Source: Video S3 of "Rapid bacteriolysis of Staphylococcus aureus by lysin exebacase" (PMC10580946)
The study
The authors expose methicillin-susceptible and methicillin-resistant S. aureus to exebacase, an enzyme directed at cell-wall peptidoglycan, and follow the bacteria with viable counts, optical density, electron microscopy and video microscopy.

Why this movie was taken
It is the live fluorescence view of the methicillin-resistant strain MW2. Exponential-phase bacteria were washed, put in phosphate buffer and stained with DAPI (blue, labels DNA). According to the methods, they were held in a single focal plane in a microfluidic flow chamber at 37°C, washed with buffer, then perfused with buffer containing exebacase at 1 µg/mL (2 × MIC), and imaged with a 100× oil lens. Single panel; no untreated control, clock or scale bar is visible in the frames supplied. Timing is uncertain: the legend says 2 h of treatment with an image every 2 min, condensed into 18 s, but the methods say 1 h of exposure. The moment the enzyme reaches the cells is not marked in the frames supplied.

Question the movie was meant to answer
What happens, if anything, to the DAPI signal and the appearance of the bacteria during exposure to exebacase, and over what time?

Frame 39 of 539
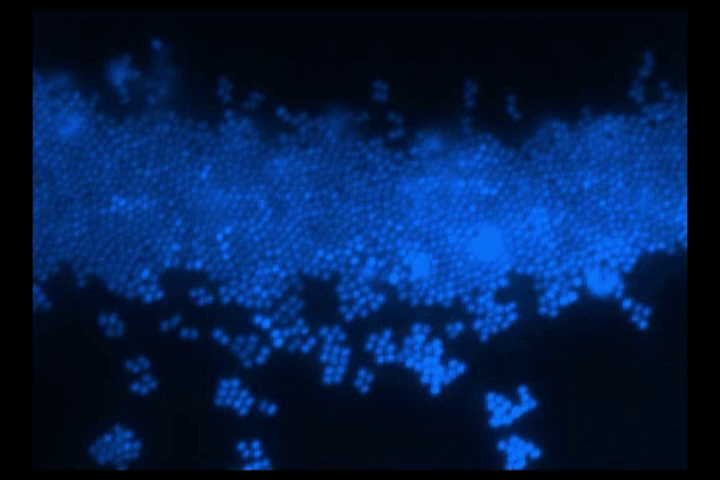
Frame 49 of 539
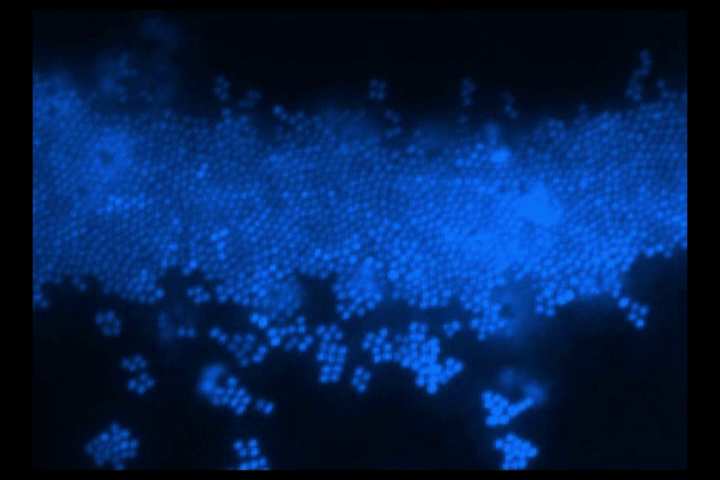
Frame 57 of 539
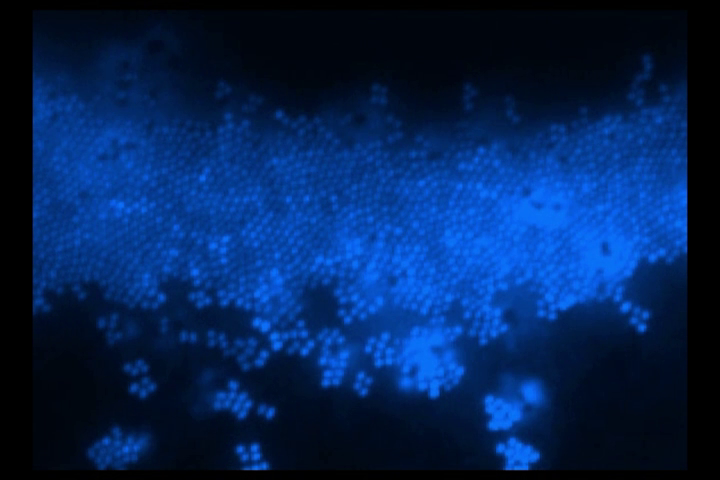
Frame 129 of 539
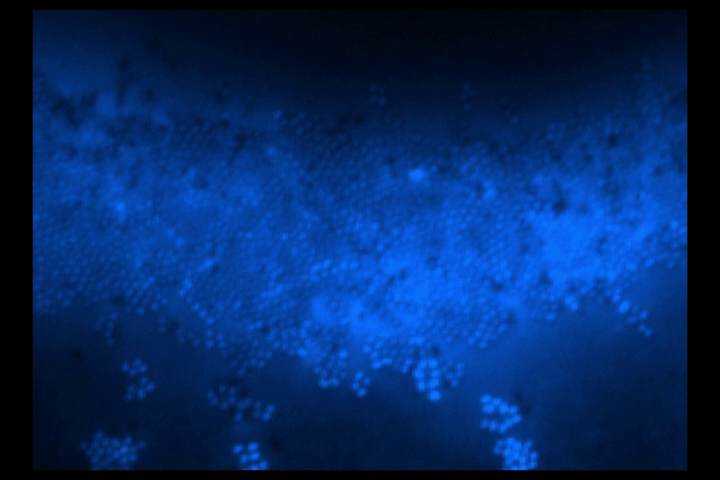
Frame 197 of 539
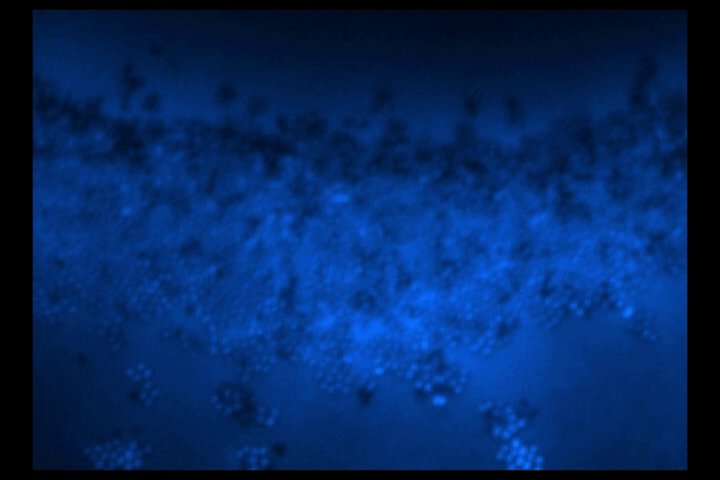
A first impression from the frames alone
Some cocci seem to go dark quietly, without a bright DNA cloud. Seen: these groups dim over many images while keeping compact outlines (57-139), match the surrounding glow, and then stand as dark bodies (154-197). No bright cloud is visible beside them in the supplied frames. Cocci at the upper left end lost their outline in one step with a cloud (21-47). Inference: there may be two routes, explosive rupture that ejects the chromosome and slower leakage of dye or DNA through a small breach, perhaps with the cell body kept. If so, dark bodies are not all burst ghosts. Clouds could be missed between 2 min images, and the rising background contributes to the contrast reversal.

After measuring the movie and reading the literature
Quiet fading is real, its cause unproven
Small groups of bacteria treated with a wall-cutting enzyme do fade slowly, and only one of seven groups has a clear DNA cloud beside it, but fading dye and a brightening background could explain this without a second way of dying.

What cannot be settled first: the movie has no untreated cells, bleaching control or seconds-scale sampling, and the per-cell test that should separate sudden from gradual loss gave conflicting answers. Across 21 cocci above the band, three versions counted 9, 6 and 17 with a step. Two, D1 and F1, pass all three. The cause is therefore open.

The fading is real. In 5 of 5 groups measured, contrast falls steadily over frames 56-151 while the surrounding glow rises, then reverses to dark. Outlines stay separate meanwhile.

The absence of clouds holds for most groups but not all. Group C has a bright cloud touching it in one still, frames 152-163, visible in supplied frame 154. It scores 39.9, against at most 17.3 at 19 control points of similar height. Brightening near B, E, F and G is no greater than often seen along the band rim, so it cannot be assigned to them; A and D have none. Even group C does not show a clean fade-then-burst: three of its cells had already lost almost all contrast before their largest deviation, and their raw brightness barely changed.

The ordinary explanation I favour, at about 60%, is bleaching or dye washout plus a rising background, with final rupture hidden because little contrast remains. Simulated steps support the last point: found every time with 25 units left, in 13% with 10. Brighter cells lower in the field fade first and then drop, one by over 100 units. In Video S4, with a black background, cells still bright at the end had faded to 47%; early dimming did not predict when a cell was lost (n=190), and most losses were fast, 62 of 67 within 20 frames. Only 45% of 352 losses there had a measurable cloud, so a missing cloud is weak evidence for a quiet death.

Several measurements go the other way. Upper cells dim about twice as fast as lower ones and unevenly. Five of 67 S4 cells faded over more than 20 frames and one over more than 60. A within-group link between faster dimming and earlier loss was suggestive (p=0.058, post hoc). S4 is another strain and microscope. A slow leak remains possible, about 20%.

The paper describes rapid DAPI loss, ghosts and forceable ejection, not single-cell kinetics. The burster/leaker split is known in shocked E. coli (PMC3869158). Nothing new is shown here: the darkness of a body does not reveal how it died.

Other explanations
(a) Slow leak in MW2 before or instead of rupture: about 20%. For: gradual loss in most upper cells, no attributable cloud in 6 of 7 groups, faster dimming near the top, and a weak within-group link of faster dimming to earlier loss (22 cells, p=0.058, post hoc, values hand-entered). Against: no such link in S4; S4 losses mostly fast (62 of 67 within 20 frames). (b) Two separate routes, burst or quiet: included in (a) and no more than half of it; no bimodality was shown. (c) Focus change as main cause: about 10%. For: image 12 is blurred, and dark bodies are larger than lit cells (A 140-180 to 487-537 px). Against: dimming runs through sharp images 5-11. (d) Uneven illumination or enzyme and wash exposure across the field: about 10%; would explain upper versus lower; untested.

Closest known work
Nearest: PMC3869158 (passages opened), E. coli lacking mechanosensitive channels after osmotic downshock: 'bursters' and 'leakers', GFP loss set against a bleaching control. Same idea; differs in organism, trigger and reporter. What would be left as new is only the case (S. aureus, lysin, DNA dye), and that is not demonstrated here. PMC3565739 (passages opened): PlyC on Streptococcus, lysis beyond a 15-24 nm wall hole. PMC10714810 (passages opened): engineered lysin, local bulging in A. baumannii. PMC10580946 (source, opened): burst route. Searches 20-22, 26-28, 31, 34 showed no quiet-versus-burst split for S. aureus under a lysin (abstract openings only).

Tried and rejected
My first reading that slow dimming 'then' ends in a step in six of seven groups: withdrawn after checks. Clouds beside B, E, F, G: withdrawn after the rim-matched control; the earlier empty-field limit of 5.4 was too easy. 'No S4 loss over 60 frames': withdrawn, the window was too short (1 of 67). First S4 'slow' list of 50: mostly neighbour halo. Displacement-corrected decay: depends on the assumed fraction (ghosts 0.1-0.45). Dark area as swelling: blur not excluded. Images 0-2 ignored because compression merges cells.

